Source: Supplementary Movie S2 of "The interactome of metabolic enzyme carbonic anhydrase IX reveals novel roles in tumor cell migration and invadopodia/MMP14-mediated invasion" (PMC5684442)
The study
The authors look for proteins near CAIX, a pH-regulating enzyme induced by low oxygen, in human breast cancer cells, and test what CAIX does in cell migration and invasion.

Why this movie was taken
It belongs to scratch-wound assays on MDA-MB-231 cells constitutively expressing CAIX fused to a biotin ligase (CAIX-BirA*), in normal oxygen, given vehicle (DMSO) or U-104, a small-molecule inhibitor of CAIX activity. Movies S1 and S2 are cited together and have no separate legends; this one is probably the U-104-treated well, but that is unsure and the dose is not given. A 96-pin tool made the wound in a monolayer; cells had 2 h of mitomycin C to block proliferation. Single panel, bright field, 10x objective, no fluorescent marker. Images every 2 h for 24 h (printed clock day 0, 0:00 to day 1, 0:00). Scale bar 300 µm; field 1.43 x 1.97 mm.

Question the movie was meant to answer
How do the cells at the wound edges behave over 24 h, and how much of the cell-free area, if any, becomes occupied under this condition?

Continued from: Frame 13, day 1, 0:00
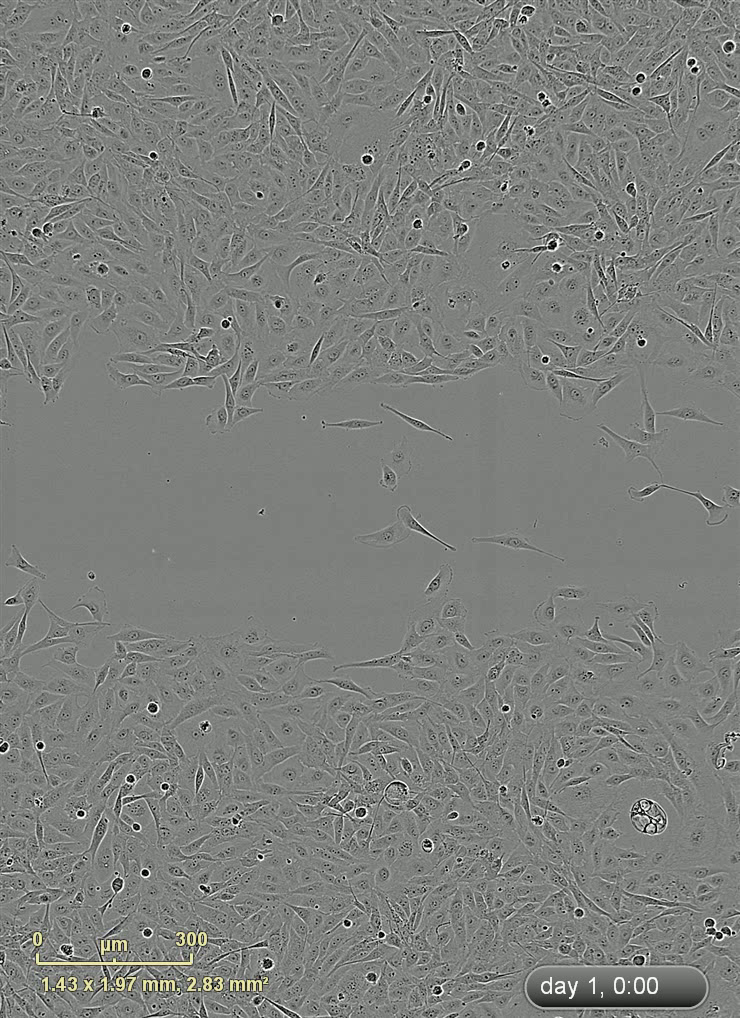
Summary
MDA-MB-231 cells close a wound mainly as loosely connected individuals that use actin-driven protrusion, adhesion and rear retraction. CAIX could support these steps: in other cells it sits in lamellipodia and speeds migration through its catalytic activity, while initial adhesion and spreading depend on its proteoglycan domain (PMC3787331). pH was not seen here. At 0:00 many cells were round and the strip was about 0.73 mm wide. By 2:00 to 4:00 most had flattened and polarised, and a few led outward. From 6:00 to 10:00 single cells crawled at up to about 25 to 35 µm/h, but the lower leader turned along the wound and the strip narrowed only to about 0.57 mm. By 16:00 many edge cells lay end to end along the margins, leaving about 0.5 mm. Around 20:00 a lower chain parted as one cell pulled forward. At 24 h about 0.46 mm remained open. The cells therefore stayed motile, but weak cohesion and poor persistence probably limited their collective advance.

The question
The edge cells spread, polarised and advanced unevenly, often turning along the margin or leaving it alone. They occupied a little over a third of the cell-free strip in 24 h, each front averaging about 8 µm/h for 10 h and about 4 µm/h afterwards; scattered cells add slightly to the occupied area. Comparing 0:00 with 24 h shows the incomplete closure, while 4:00, 10:00 and 16:00 show the change in edge behaviour. In companion Movie S1, probably the vehicle well, each front averaged about 17 µm/h over the first 10 h, scattered cells bridged the gap by about 18:00 and roughly 90% was occupied at 24 h. This fits slowed migration under CAIX inhibition, with spreading and polarity intact. It is not proof: the treatment labels are unconfirmed, there is one well of each, and the companion began about 1.5 times denser. Elsewhere U-104 was reported to slow MDA-MB-231 cells by only about 10%, in hypoxia (PMC8584155), so density or another difference may add to the contrast.

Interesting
First, crawling and closure are uncoupled: stranded cells moved 50 to 140 µm between observations while the fronts barely advanced. Directional persistence, rather than speed, may limit closure, and so may low cell density, which leaves fewer neighbours to push or follow. I am fairly confident of the mismatch, less of the cause. Automated tracking at 5 to 10 min intervals in density-matched wells, with and without U-104, would test it.

Second, a giant cell in the lower population rounded by 8:00, re-spread by 12:00 and rounded again by 22:00, with fewer, larger vacuoles at 24 h. This could reflect repeated loss and recovery of adhesion, failed mitosis or vacuole swelling and fusion. The shape changes are clear, the mechanism is not. DNA and membrane labels, a viability dye and a fluid-uptake tracer would separate these.

Third, a stranded cell divided between about 4:00 and 6:00 despite mitomycin C, probably having already replicated its DNA. I am fairly sure of the division, but one event says little about its contribution to filling. An EdU pulse with a histone reporter would measure this.

